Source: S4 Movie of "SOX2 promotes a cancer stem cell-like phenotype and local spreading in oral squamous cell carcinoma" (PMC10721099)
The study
The authors measure cancer stem cell marker genes in oral tumours and their resection margins, then transiently knock down the transcription factor SOX2 in two human tongue squamous carcinoma lines, CAL27 and SCC15, and test migration, sphere formation and response to cisplatin.

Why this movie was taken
It is one of four wound healing time lapses (CAL27 and SCC15, each with control siRNA or siSOX2). This one shows SCC15 cells transfected with siRNA against SOX2; the matching SCC15 control is a separate movie. A cell monolayer was scratched by hand with a pipette tip to leave a cell-free gap. Single panel, greyscale transmitted light (looks like phase contrast; the mode is not stated), no fluorescent marker described. Leica THUNDER DMi8, 10x. The caption gives 72 h, although the methods list 0, 24 and 48 h; the frame interval is not stated and no clock is printed. 106 frames. Scale bar 100 µm.

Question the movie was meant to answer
How do SCC15 cells treated with siSOX2 behave at the edges of a scratch, and how does the gap area change over time?

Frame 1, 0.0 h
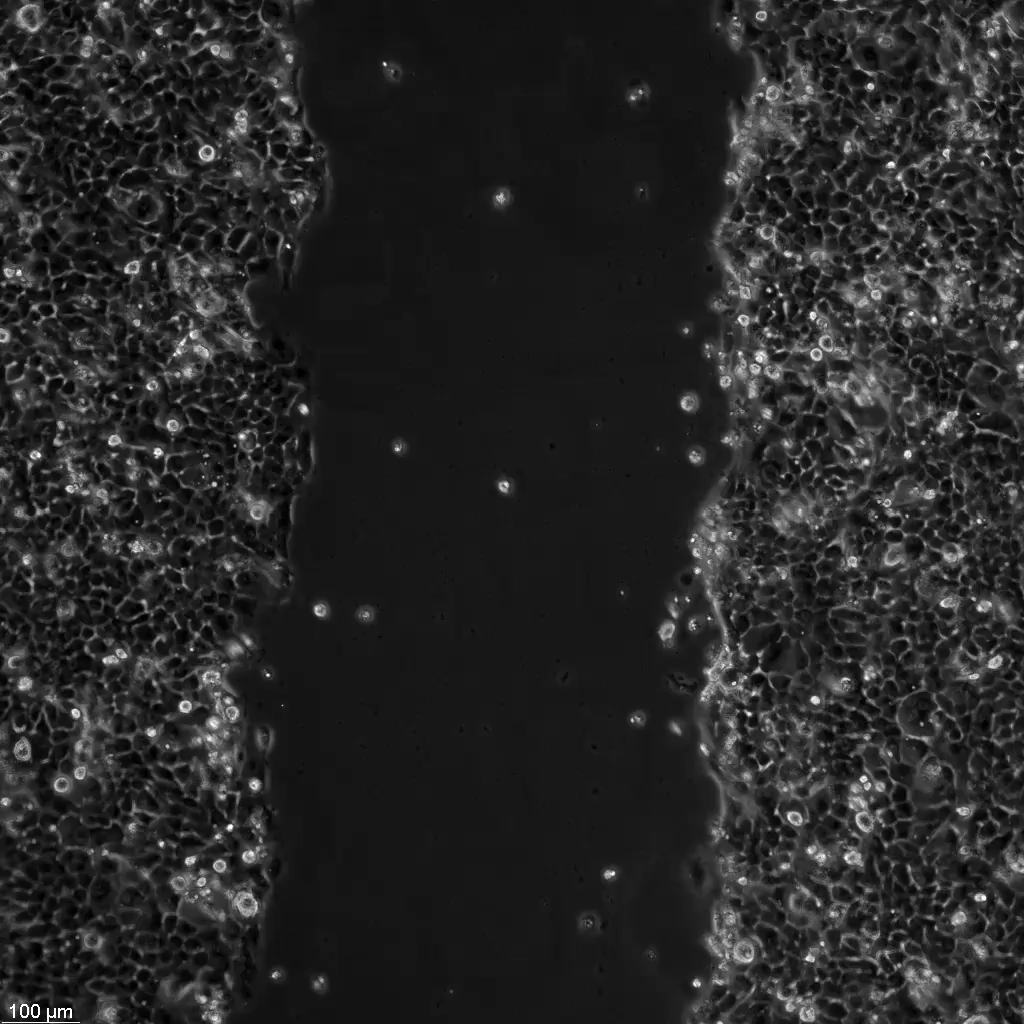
SCC15 tongue carcinoma cells keep enough epithelial character to grow as a sheet, and here they pack into a tight cobblestone joined along continuous borders. In other epithelia, scratching such a sheet frees the edge cells from contact on one side. Within hours they extend Rac- and Arp2/3-driven lamellipodia, grip the substrate through integrins and pull followers along through cadherin junctions, while division adds cells behind. SOX2 is a stemness transcription factor that could influence motility, adhesion, proliferation or survival. This movie asks how the edges advance after siRNA against SOX2. Closure alone cannot separate migration from growth, the knockdown is transient, and its effect can only be judged against the separate control movie.

The sheet has just been wounded and has not yet responded visibly. The two margins face each other across roughly 550 µm, and neither shows broad, flat protrusions. The cells along one margin are heaped and rounded, with a bright ridge that probably marks sheet pushed up or torn by the tip; the opposite margin is cleaner, with a few notches. Isolated round cells in the gap are probably scraped-off cells or debris. Bright round cells on the sheet could be dividing, dying or loosely attached; one frame cannot tell.

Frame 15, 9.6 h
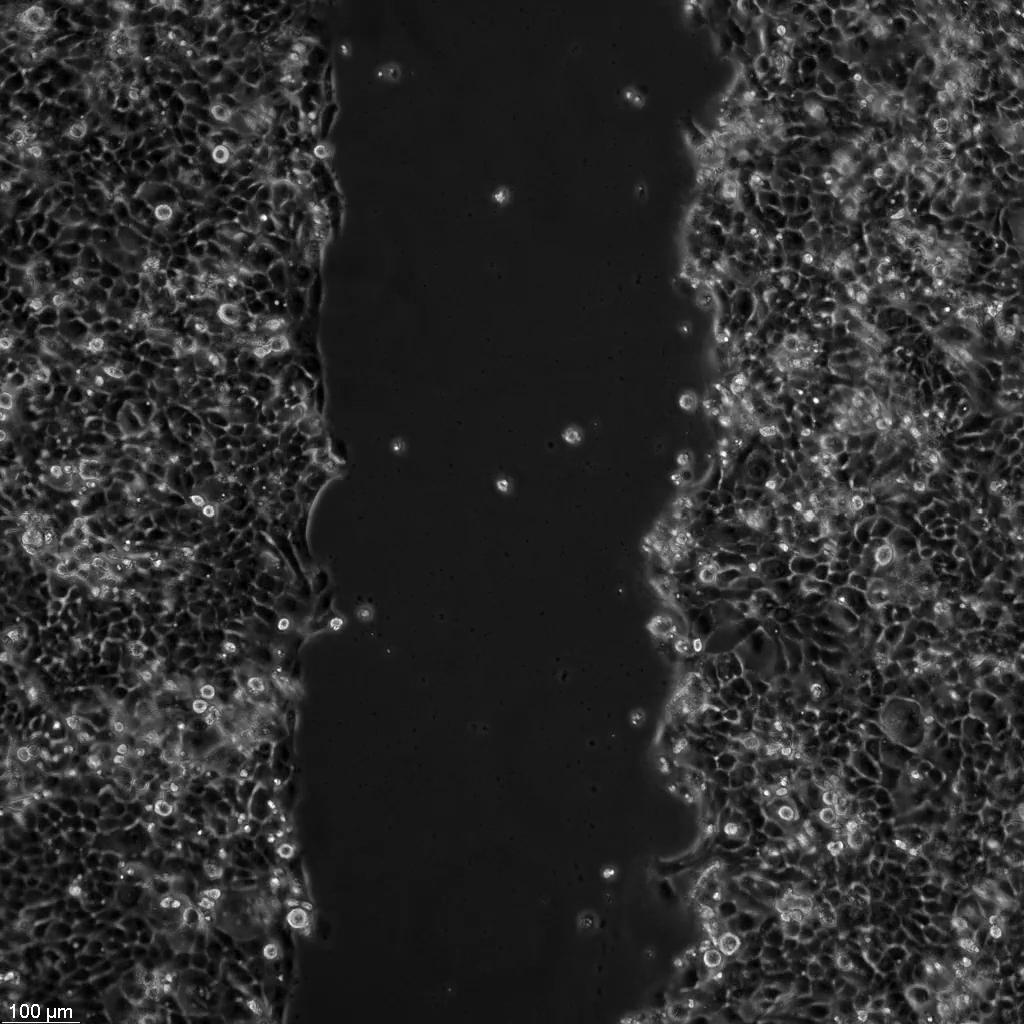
The SCC15 margins are now advancing as sheets, slowly and from both sides. The gap has narrowed steadily from about 550 to 450 µm, with each edge moving roughly 4–5 µm/h and no obvious burst. The cells stay in contact, and none visibly leaves the margin to cross alone, so junctions are probably holding and the motion is collective.

The two notches in the cleaner margin have filled, and cells there now lie stretched along the edge. Smooth concave arcs span between points that lead slightly, a shape typical of an edge under tension. In other epithelia this reflects a contractile actomyosin cable, which is a guess here without an actin marker. The heaped margin advances unevenly but just as far, so its damage has not stopped it.

Most round cells in the gap neither spread nor move, which supports their being scraped-off, inactive cells. Growth runs alongside migration: behind the cleaner margin a cell rounds at about 4 h, becomes a pair at 4.8 h and flattens by 5.5 h, the course expected of a division. How much division adds to closure is unmeasured, and without the control this pace says nothing about SOX2.

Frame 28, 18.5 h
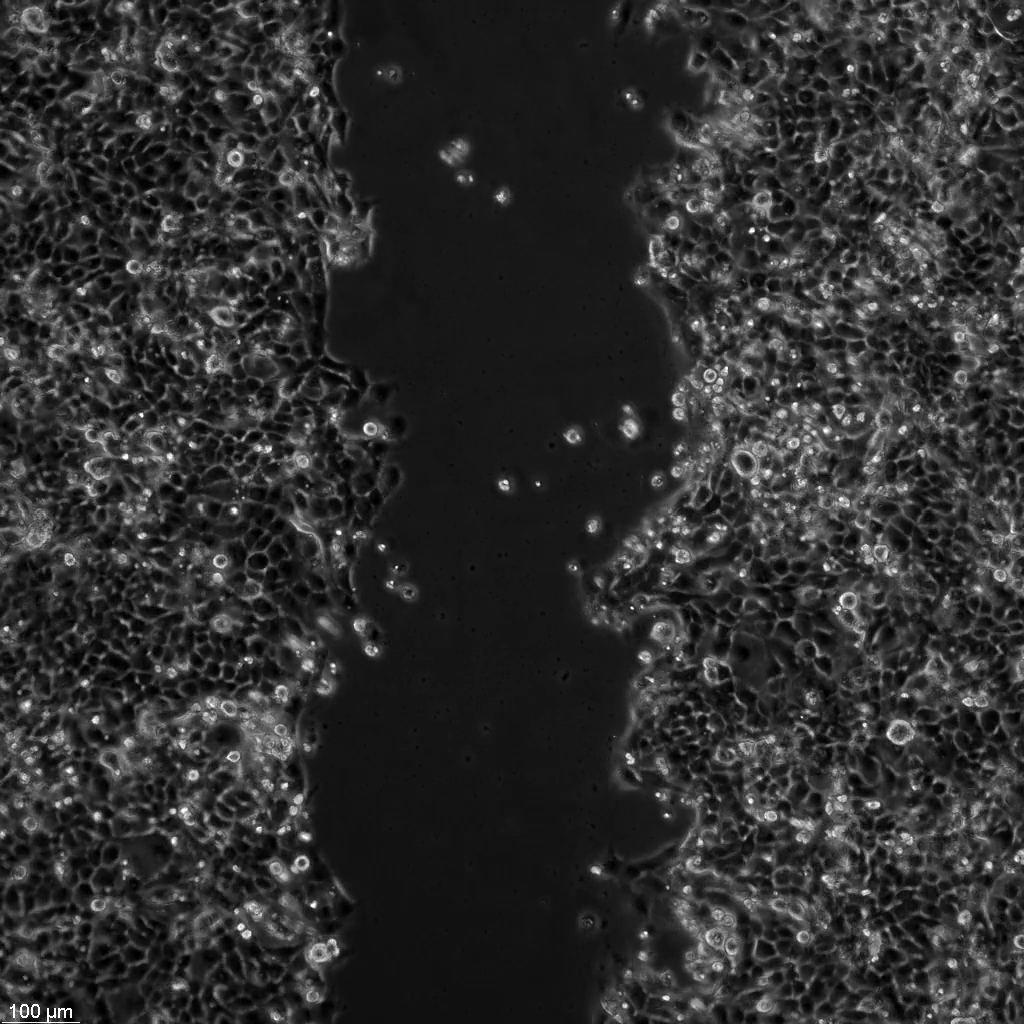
The SCC15 sheet is still closing at about its earlier pace, from roughly 460 to 360 µm on average, but the work is now shared unevenly. A few groups lead: a broad cobblestone lobe has pushed out about 90 µm from the cleaner margin, replacing a smooth concave arc, and a wedge on the heaped margin has moved nearly as far. Behind the wedge's tip, cells become elongated and lie along its flank, as if drawn toward it, while neighbouring stretches barely move. One deep bay on the heaped margin keeps its curved rim.

In other epithelia, such fingers form where edge cells gain traction and pull followers through cadherin junctions; local crowding or division pushing from behind could also contribute. The arc's conversion into a lobe suggests that any edge tension there was overcome.

Round clusters appear abruptly in the gap without crawling out, so they are probably floating shed cells that settled. Round cells also accumulate along the heaped margin; death, shedding and division remain possible.

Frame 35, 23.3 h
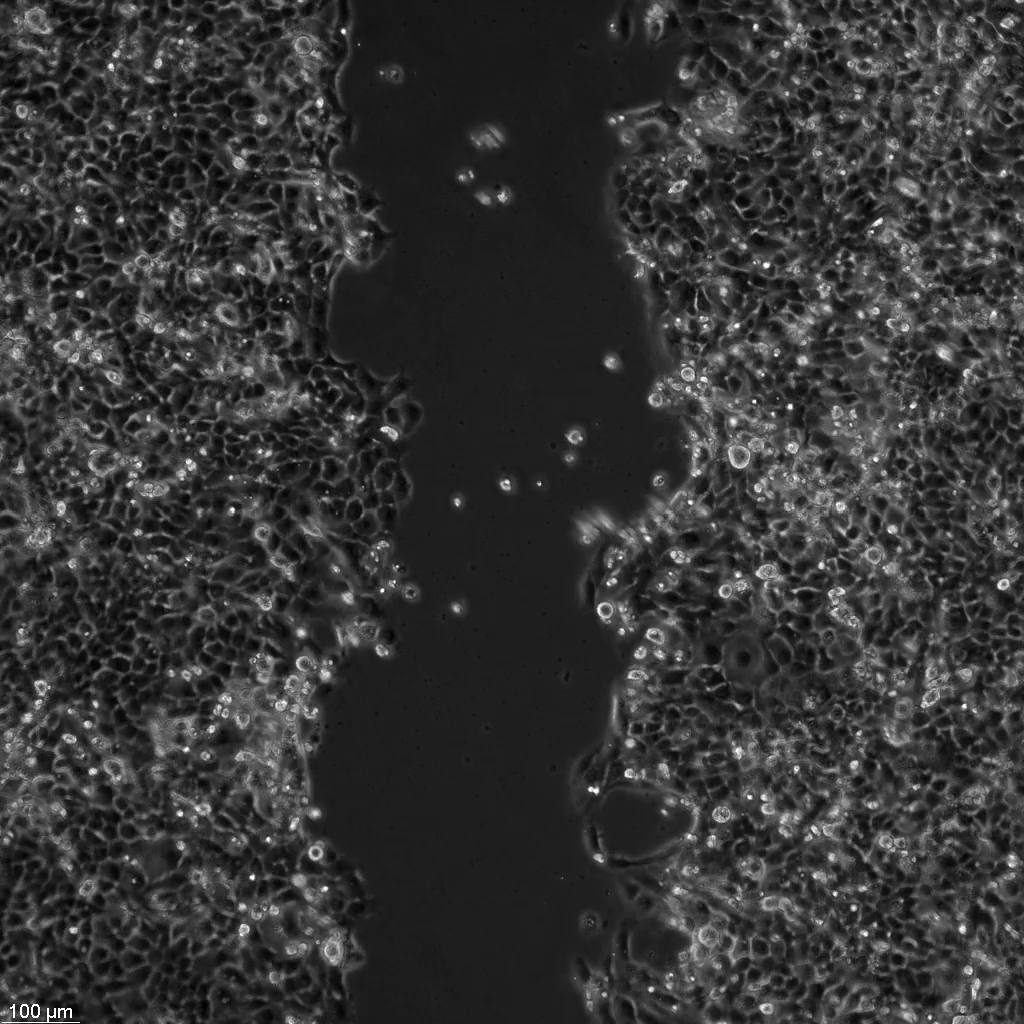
The SCC15 sheet is now closing partly by bridging its own recesses. At the mouth of the deep bay on the heaped margin, groups from both flanks extend as thin, elongated cells. They are still apart at 22.6 h and appear to meet by 23.3 h, enclosing a hole about 140 by 90 µm. The cell at the tip of one flank seems to divide on the way: it rounds up at 19.2 h, is a pair at 19.9 h and has spread again by 20.6 h. Division can therefore supply cells to a leading edge without stopping it for long. The bay's inner rim barely moved, so the flanks did the work. Joining would require new junctions, probably cadherin-based. The hole now has a smooth rim, and could shrink by crawling or by contraction of an actin ring; this frame cannot distinguish them.

Elsewhere leadership has shifted. The earlier wedge has stalled, while cells higher on the same margin advance and narrow a notch. On the cleaner margin, a new cobblestone lobe moves about 50 µm forward, yet the smooth arc just below it hardly changes. Averaged along the wound, the gap loses roughly 40 µm, close to the earlier pace. Local drive is therefore intermittent, while the sheet stays cohesive; division's share of closure remains unmeasured.

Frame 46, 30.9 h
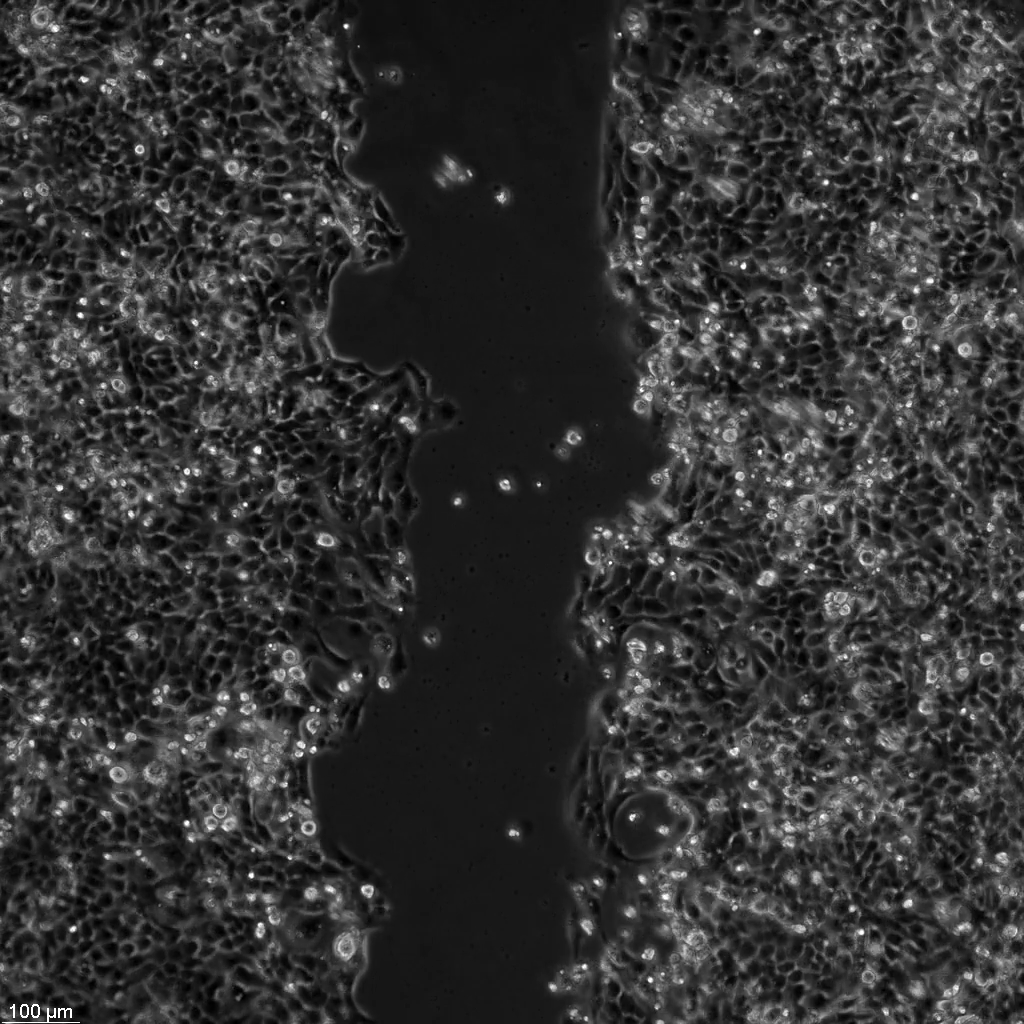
The SCC15 sheet is still closing cohesively but more slowly: averaged along the wound, the gap falls from about 325 to 280 µm, or 6 µm/h for both margins together, against nearly 10 µm/h early on. Much of the gain comes from filling recesses in the heaped margin. Its upper notch closes, leaving a straight front where elongated cells lie along the edge, and the bay lined with round cells also becomes shallower.

The bridge across the enclosed hole thickens to several cells and advances both outward and into the hole, so the join has held. The hole rounds up but shrinks only to about 100 µm; contraction of an actin ring would fit its smooth rim, but remains a guess.

On the cleaner margin, lobes advance while the arc between them stays put, deepening the recess. One flattened cell now projects from a lobe with elongated cells behind it, possibly a leader pulling followers. The earlier idea that edge tension is overcome evidently applies only locally.

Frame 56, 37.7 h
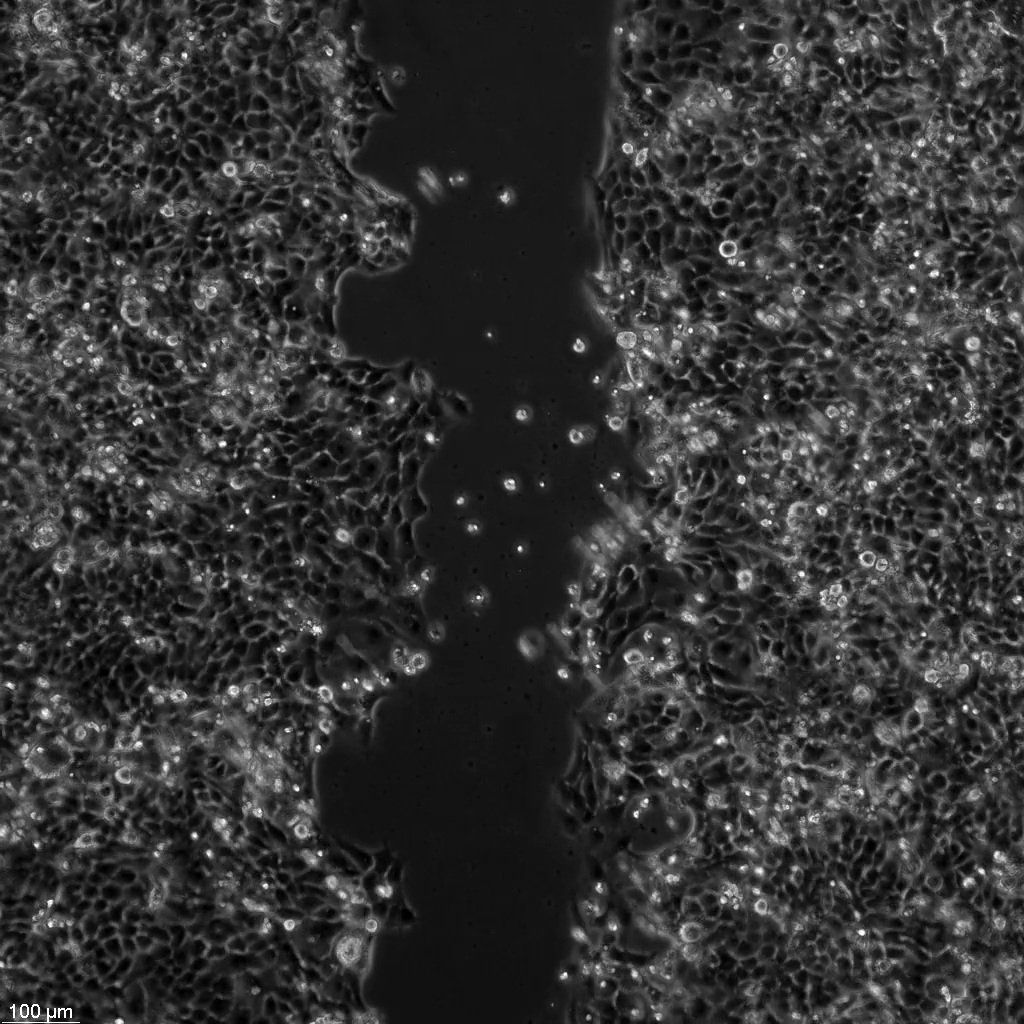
The SCC15 sheet keeps closing cohesively at roughly the reduced pace: averaged along the wound, the gap falls from about 280 to 245 µm, or 5 µm/h for both margins together. The heaped margin gains much of this by filling its bay lined with round cells. Several round cells appear in the gap just outside this bay from about 34–36 h and do not spread. They may be shed locally or have settled from the medium, and their viability is unknown.

The enclosed hole loses its round outline as cells encroach from the bridge side, while the opposite rim stays smooth. Such lopsided filling favours crawling and weakens my guess that a contracting actin ring dominates.

On the cleaner margin, lobes advance but both main concave arcs barely move. The flattened projecting cell also gains little, so it is not acting as a strong leader. Cells behind both margins look broader; spreading could help cover the area alongside any division, although focus may contribute.

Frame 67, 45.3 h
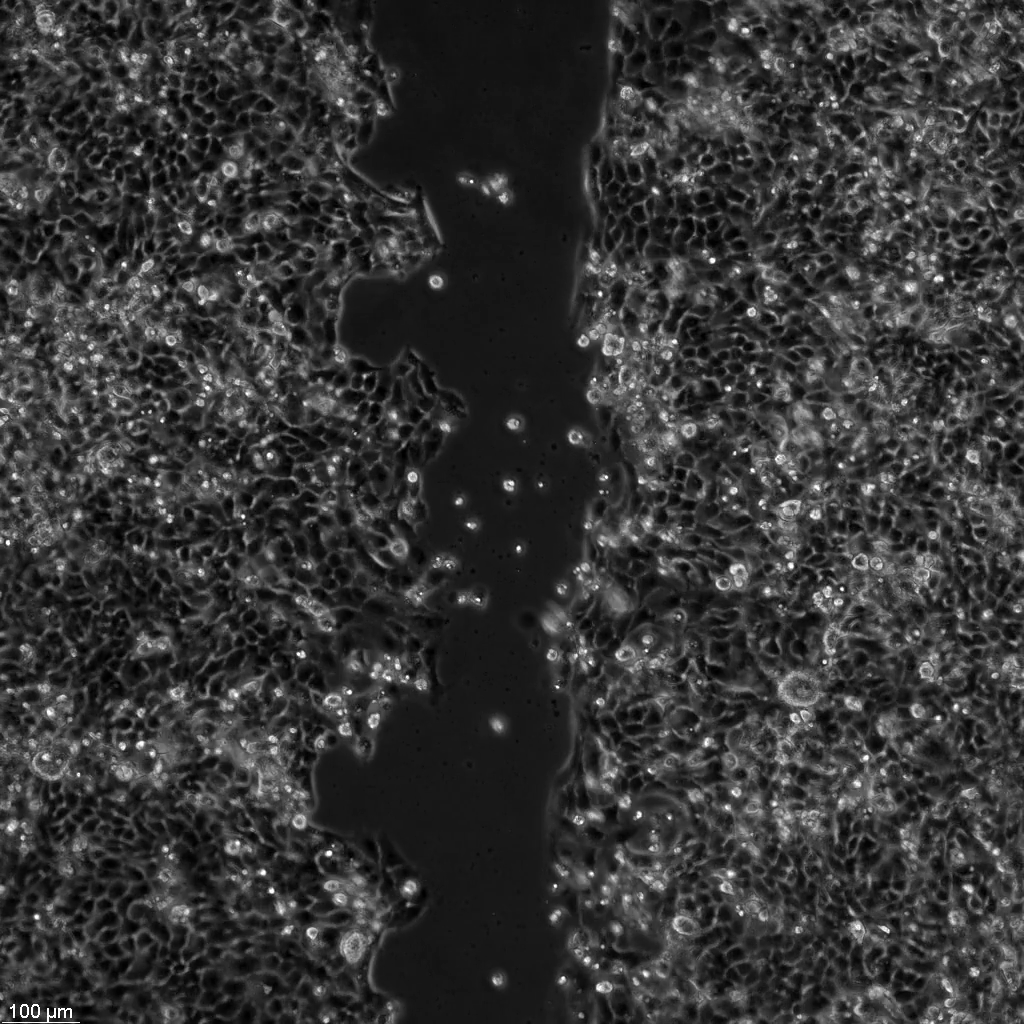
The SCC15 sheet is still closing slowly, and its enclosed hole has not healed. Averaged along the wound, the gap loses roughly 30 µm, or about 4 µm/h for both margins together. The hole shrinks only from about 95 to 80 µm across: cells move in from the bridge side, while the far rim stays smooth and nearly fixed. Round cells and some blur obscure its floor, but no continuous layer covers it. A strongly contracting ring should draw in all sides, so uneven crawling fits better. In the bay on the heaped margin, flat, elongated cells advance roughly 30 µm and straighten the edge; round cells there are carried along or sit just ahead, so they do not block it.

On the cleaner margin, a lobe gains about 40 µm, with an elongated cell along its leading edge. The bottoms of both concave arcs stay put, while the lower arc narrows from its flanks.

Division continues behind the heaped margin. Cells round up, appear as pairs at about 38 h and 41 h, and lose their rounded shape within an hour or so. Several other round cells there, including a pair, persist throughout these 7.6 h. Mitosis usually takes about an hour, so these are more likely dead, arrested or loosely attached.

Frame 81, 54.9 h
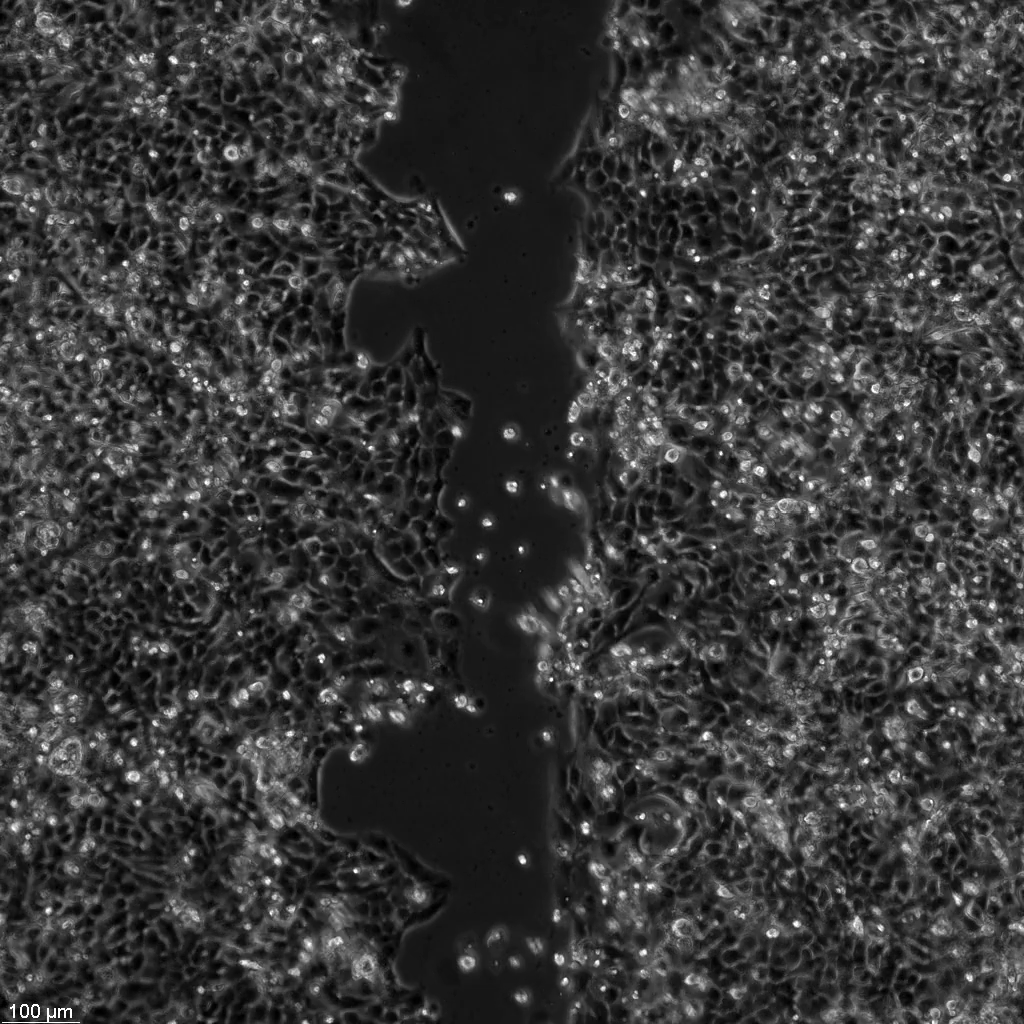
The SCC15 sheet keeps advancing cohesively at the low pace of the last interval. Averaged along the wound, the gap narrows from about 215 to 180 µm, close to 4 µm/h for both margins together, with only about 100 µm left at its narrowest. Lobes on the cleaner margin gain up to roughly 35 µm, while the bottoms of both concave arcs move 10 µm or less. The upper arc's mouth narrows as a wedge of elongated cells climbs from its lower flank, so side-closure continues, probably through crawling at the flanks. The enclosed hole behaves alike: cells push in from the bridge side and leave a comma-shaped bare patch, while the far rim hardly moves.

On the heaped margin, a cobblestone front pushes out above the midpoint while the lower stretch hardly moves. Blurred, bright clumps ride forward at its bulge, probably cells raised above the sheet, with broad cells stretched obliquely behind.

A cluster in the gap disperses and others settle later, confirming loose attachment. The round pair in the sheet still persists, strengthening the case against ordinary mitosis. Without the control, this slow pace cannot be assigned to siSOX2.

